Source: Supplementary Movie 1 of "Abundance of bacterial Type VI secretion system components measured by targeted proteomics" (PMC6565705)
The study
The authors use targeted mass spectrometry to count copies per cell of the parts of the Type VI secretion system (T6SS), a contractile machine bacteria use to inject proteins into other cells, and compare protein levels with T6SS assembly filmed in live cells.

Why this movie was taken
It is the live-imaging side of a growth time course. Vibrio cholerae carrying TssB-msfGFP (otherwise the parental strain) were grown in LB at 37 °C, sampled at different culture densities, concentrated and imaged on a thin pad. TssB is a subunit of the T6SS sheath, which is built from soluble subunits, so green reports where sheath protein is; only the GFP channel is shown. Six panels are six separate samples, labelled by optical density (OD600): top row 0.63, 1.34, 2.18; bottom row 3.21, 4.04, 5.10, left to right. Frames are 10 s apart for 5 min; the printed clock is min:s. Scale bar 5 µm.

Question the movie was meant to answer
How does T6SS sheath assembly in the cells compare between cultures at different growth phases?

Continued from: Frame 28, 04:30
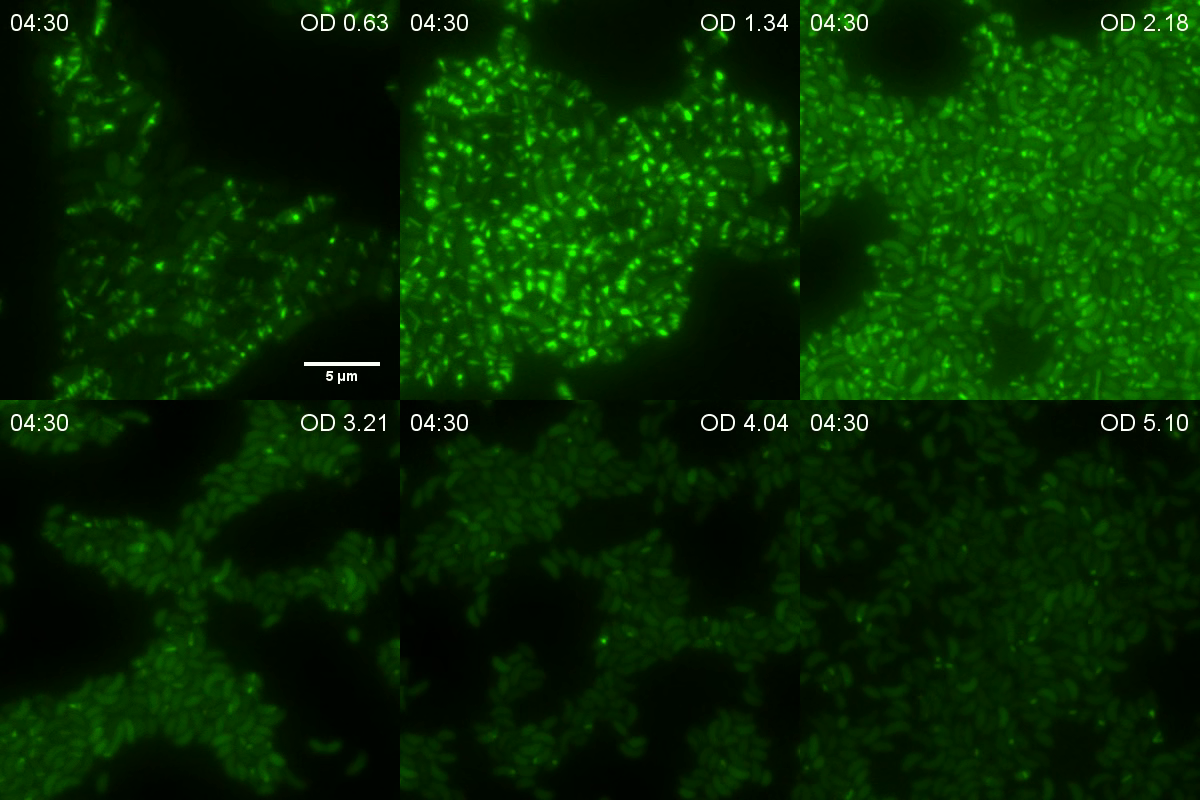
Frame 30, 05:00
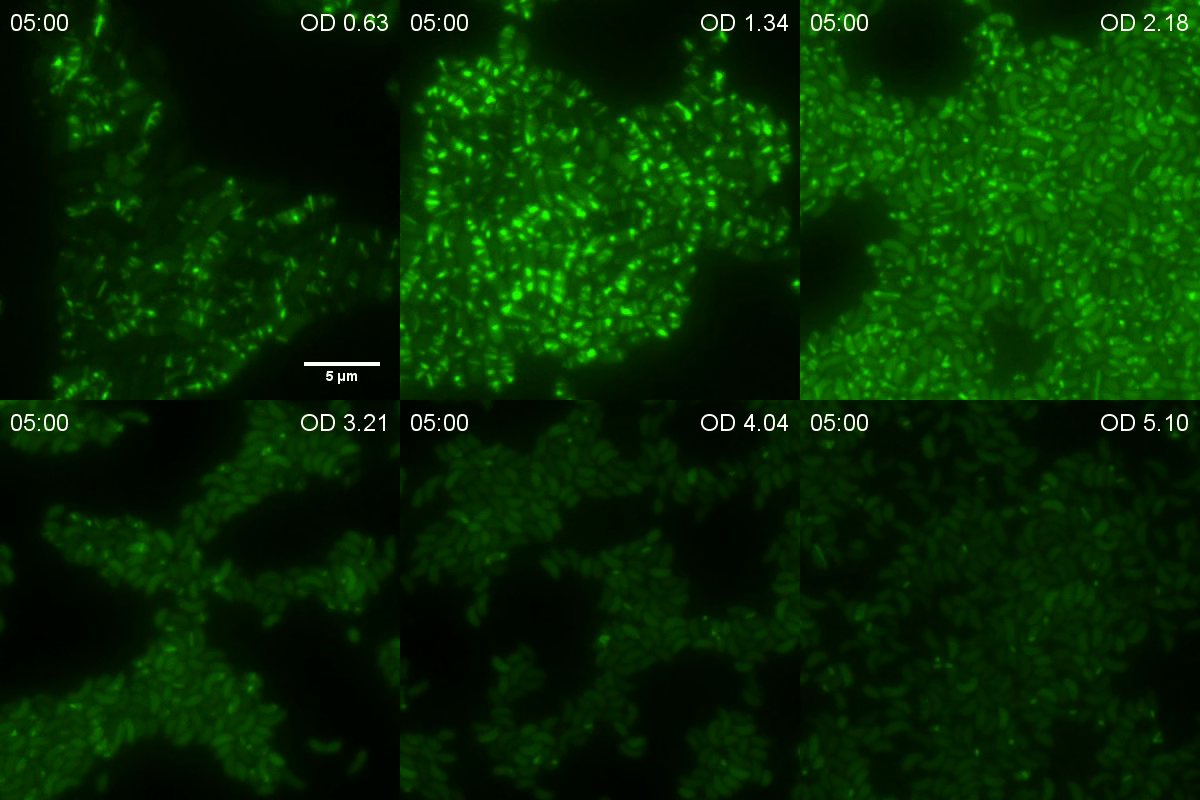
The cells are still taking sheath apart as the movie ends. At OD 4.04, the edge focus of the central cluster loses its compact peak between 4:30 and 5:00, but most of its TssB remains in the same cell as a wider, lumpy patch. A contracted sheath falling into pieces fits this, as reported after ClpV binding (PMC4632598), although a tilting cell or a loosening aggregate could look similar.

At OD 0.63, the sheath that fired last at the left of the group is still a short, bright rod, and streaks brighten toward the right side. At OD 1.34, fine bands exchange across the mass, but the lower central group persists. At OD 2.18, the long streak beside the cell-free gap ends the movie at its full 2.3 µm, more than four minutes after it reached that length, so it is an extended sheath that did not fire or a stable aggregate.

Over five minutes, assemblies were most numerous at OD 0.63 and 1.34, modest relative to the large soluble pool at OD 2.18, and rare later. The late cells still completed extension, contraction and dismantling, so growth phase mainly changes how many sheaths start. Factors upstream of polymerisation, perhaps baseplate or membrane-complex supply, probably limit OD 2.18; lower TssB may add to this later.

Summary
The T6SS builds a long TssB/TssC sheath on a membrane-anchored baseplate. From other work, the sheath contracts to about half length in under 5 ms to fire, and ClpV then returns its subunits to the soluble pool (PMC4632598). TssB-msfGFP shows sheath as streaks, bands and foci, and free subunits as diffuse signal.

At OD 0.63, cells with a faint soluble pool kept remaking sheath. One streak grew from 0:30 to 1:20 at about 20 nm/s, held 2 µm, shortened and brightened between 2:50 and 3:00, and was nearly gone by 4:30; a neighbour did the same at 4:20. At OD 1.34, most cells carried bright bands throughout; one row was lost by 2:30 while others formed. At OD 2.18, the soluble pool was large and foci small, and one 2.3 µm streak stayed extended from 0:40 to 5:00. From OD 3.21, TssB looked scarcer and assemblies were few. Even so, an OD 5.10 sheath extended from 1:10, contracted by 2:20 and faded by 3:40. An OD 3.21 focus faded slowly over about four minutes. Each contraction fell between two frames.

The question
Largely answered for relative abundance. Sheath assembly is frequent at OD 0.63, most extensive at OD 1.34, small relative to the soluble pool at OD 2.18, and sparse from OD 3.21 to 5.10. The 0:00 frame already shows this ranking. Turnover differs less than number: about 60–65% of foci at OD 0.63 and 1.34 still have a focus at the same place 40 s later, against 65–80% in the other cultures. Full cycles at OD 0.63 and 5.10 show that late assembly is rare rather than off. The movie cannot time contraction, and crowding hides individual sheaths at OD 1.34. Comparing TssB amounts assumes shared display scaling, and each density is one field.

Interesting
1. TssB is plentiful but mostly unassembled at OD 2.18, so baseplate, membrane-complex or effector-loaded tip supply may limit initiation. The paper's Supplementary Movie 4 shows a similar look in cells lacking the baseplate part TssE, and Movie 2 shows fewer assemblies despite strong diffuse TssB after 20 min of CAM. The mismatch is clear; the cause is a guess. Image labelled baseplate proteins with TssB, and overexpress candidates.

2. Distinct foci rise from about 90 to 160 at OD 2.18 and from about 20 to 45 at OD 5.10 by 2:30–3:10, in all parts of the OD 2.18 field. Transfer to the pad may revive assembly. The CAM-treated cells of Movie 2 show no such rise, so new protein synthesis may be needed. Confidence is moderate, since focus may have shifted. Count foci in z-stacks on pads with and without nutrients or CAM.

3. Waiting before firing varies widely: about 90 s and 60–90 s for the two OD 0.63 sheaths, roughly 10 s at OD 5.10, and more than four minutes without firing at OD 2.18. These are four single sheaths, and the last could be an aggregate. Contact with neighbours or a faulty baseplate may set the delay. Use 1–2 s imaging of sparse cells with labelled ClpV to measure it.

